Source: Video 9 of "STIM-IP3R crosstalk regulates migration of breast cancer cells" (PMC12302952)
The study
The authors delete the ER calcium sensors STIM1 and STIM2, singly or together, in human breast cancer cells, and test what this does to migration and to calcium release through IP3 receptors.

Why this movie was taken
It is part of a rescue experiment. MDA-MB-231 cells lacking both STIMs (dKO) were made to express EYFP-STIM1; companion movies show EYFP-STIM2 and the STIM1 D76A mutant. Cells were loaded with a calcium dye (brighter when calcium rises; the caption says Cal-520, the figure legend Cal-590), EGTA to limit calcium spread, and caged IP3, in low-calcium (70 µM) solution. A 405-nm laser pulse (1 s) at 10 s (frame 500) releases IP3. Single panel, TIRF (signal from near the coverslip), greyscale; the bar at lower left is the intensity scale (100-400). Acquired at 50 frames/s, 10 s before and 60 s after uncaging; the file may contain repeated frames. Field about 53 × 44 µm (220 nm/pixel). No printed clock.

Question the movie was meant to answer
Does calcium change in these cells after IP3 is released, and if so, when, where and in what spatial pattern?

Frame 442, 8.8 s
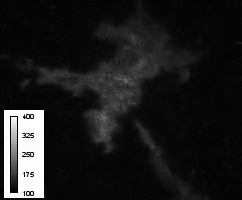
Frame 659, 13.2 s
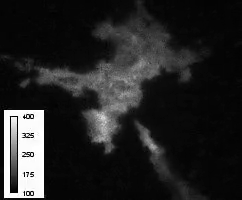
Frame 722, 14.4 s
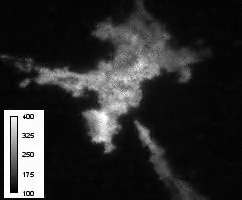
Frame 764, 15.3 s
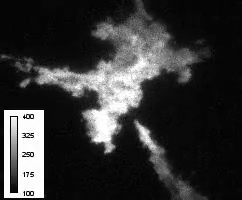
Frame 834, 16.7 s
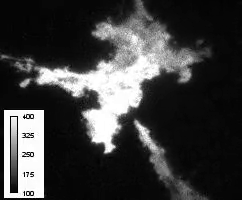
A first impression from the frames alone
Puffs die out by about 16-17 s, yet calcium keeps climbing smoothly for several more seconds. Frames show brief flares at scattered sites from 10.1 s to about 15 s. The regions still on scale then rise smoothly to a peak at 21-23 s without flares. In HEK cells, puffs also stop before the global peak, after partial ER depletion, while a diffuse mode of release continues (PMC7253181). That a similar switch occurs here is inference. Diffuse release, store-operated entry through EYFP-STIM1 and Orai, or clustered receptors held open would all look smooth. The background does not explain this two-phase course. Saturation hides the centre and lobe, so the case rests on the dimmer regions.

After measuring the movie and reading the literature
Calcium puffs stop before the calcium peak
In this one cell, brief local calcium flashes follow the release of IP3 for about six seconds and fade out while overall calcium goes on rising smoothly for several more seconds, a pattern the source paper itself plots and explains.

First, the limits. Raw full-rate data, an Orai blocker and an ER sensor were not available, so the cause is untested. This is one cell, sampled every 0.12 s.

The first reader's observation holds. Soon after the flash, brief local flares appear; calcium then climbs across the cell, and the flares fade before the top. In pixels that never clip, strong events number 1 in the ten seconds before the flash, 58 from 10 to 16 s and none from 16 to 25 s, while mean calcium peaks at 21.4 s. The ending is a fade, not a cut: a looser threshold finds 9 events at 16-17 s, and fluctuations at the active sites are still raised then. By 17 s about 77% of the rise is complete.

Are flares merely hidden? At sites that had flared, fluctuations from 17 to 21.4 s match five late windows by variance, skew and tail; adding three artificial flares per second of 8 grey levels, under half the typical early size of 18, would have shown. Smaller ones could be missed. At matched brightness on the decline flares are scarcer (6 in 1.0 s up, 2 in 3.1 s down), a small count.

Of five other movies, one repeats the pattern clearly: the EYFP-STIM2 cell, where flares run to 19-20 s and calcium peaks at 23 s, although raised skew leaves room for small flares near its peak. A STIM1-null LM2-4 cell does so only partly: flares continue to 80% of the rise and some return. WT and double-knockout cells keep flaring without a large rise, and the D76A cell rises with almost no flares.

The likeliest account is that puffs end, perhaps as the ER partly empties, while diffuse IP3-receptor release continues. That is inferred from HEK-cell tests (PMC7253181) and the authors' argument. Store-operated entry is less likely, since the bath held 70 uM calcium to avoid it, but was not blocked. Receptors held steadily open would look the same.

None of this is new. Fig. 6D shows a STIM1 trace closely like this movie; Fig. 6G and H plot rising global calcium against falling puff release, the legend says so, and Fig. 6A draws the switch. Figs 5 and 7 carry the same message. The general phenomenon was published in 2020. What remains is only this cell's timing. Interest is low.

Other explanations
1. Store-operated entry through EYFP-STIM1/Orai as main late source (about 0.12). For: STIM1 is overexpressed, TIRF views the membrane, and 70 uM calcium is low, not zero. Against: the bath was chosen to avoid entry; HEK cells show the same order in zero calcium. No blocker here.
2. Puffs go on but shrink below detection, by dye compression, EGTA exhaustion or lower flux (about 0.12). For: 10-level events are found only 55% of the time and 5-level ones 2-3%; raised skew in v10. Against: pooled site statistics at 17-21.4 s match late windows and would shift with 8-level puffs at 3/s; few events at matched brightness on the decline, though small counts, and IP3 or ER calcium may be lower then.
3. Clipping, background or compression artefact (<0.03): never-clipped pixels give the result and injected events are found.
4. Calcium or dye signal spreading from the clipped centre (<0.05 as the whole account): half-rise times 5th to 75th percentile 14.9-15.6 s, but 95th 17.7 s because of the process.
5. Clustered receptors held open: not separable from diffuse release here.

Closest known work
PMC12302952 (source, opened): same experiment and same conclusion, plotted as averages of 19 STIM1 cells and a single trace.
PMC7253181 (opened, passages): nearest independent paper. Same: puffs end before the peak and release continues smoothly. Differs: mainly HEK cells, no STIM manipulation, faster, with dye-saturation and ER-depletion tests lacking here.
PMC9971896 (not opened, abstract): ending of single puffs by IP3 dissociation. PMC8302619 (not opened, abstract): KRAP licensing of puffs and global signals.
Left as new: only the fading time in this one cell (about 17 s, three-quarters of the rise).

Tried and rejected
A looser threshold was set aside for main counts because it gave many events before the flash in both dim cells (3.5-11.5 per s here), but its 9 events at 16-17 s are reported. Clipping rejected with never-clipped pixels. Brightness masking rejected as the sole cause by injection, pooled site statistics and, weakly, level matching. A travelling wave was not supported in the main cell. Puff share of total calcium not attempted: 0.12-s sampling misses short puffs and the grey scale is an 8-bit display.

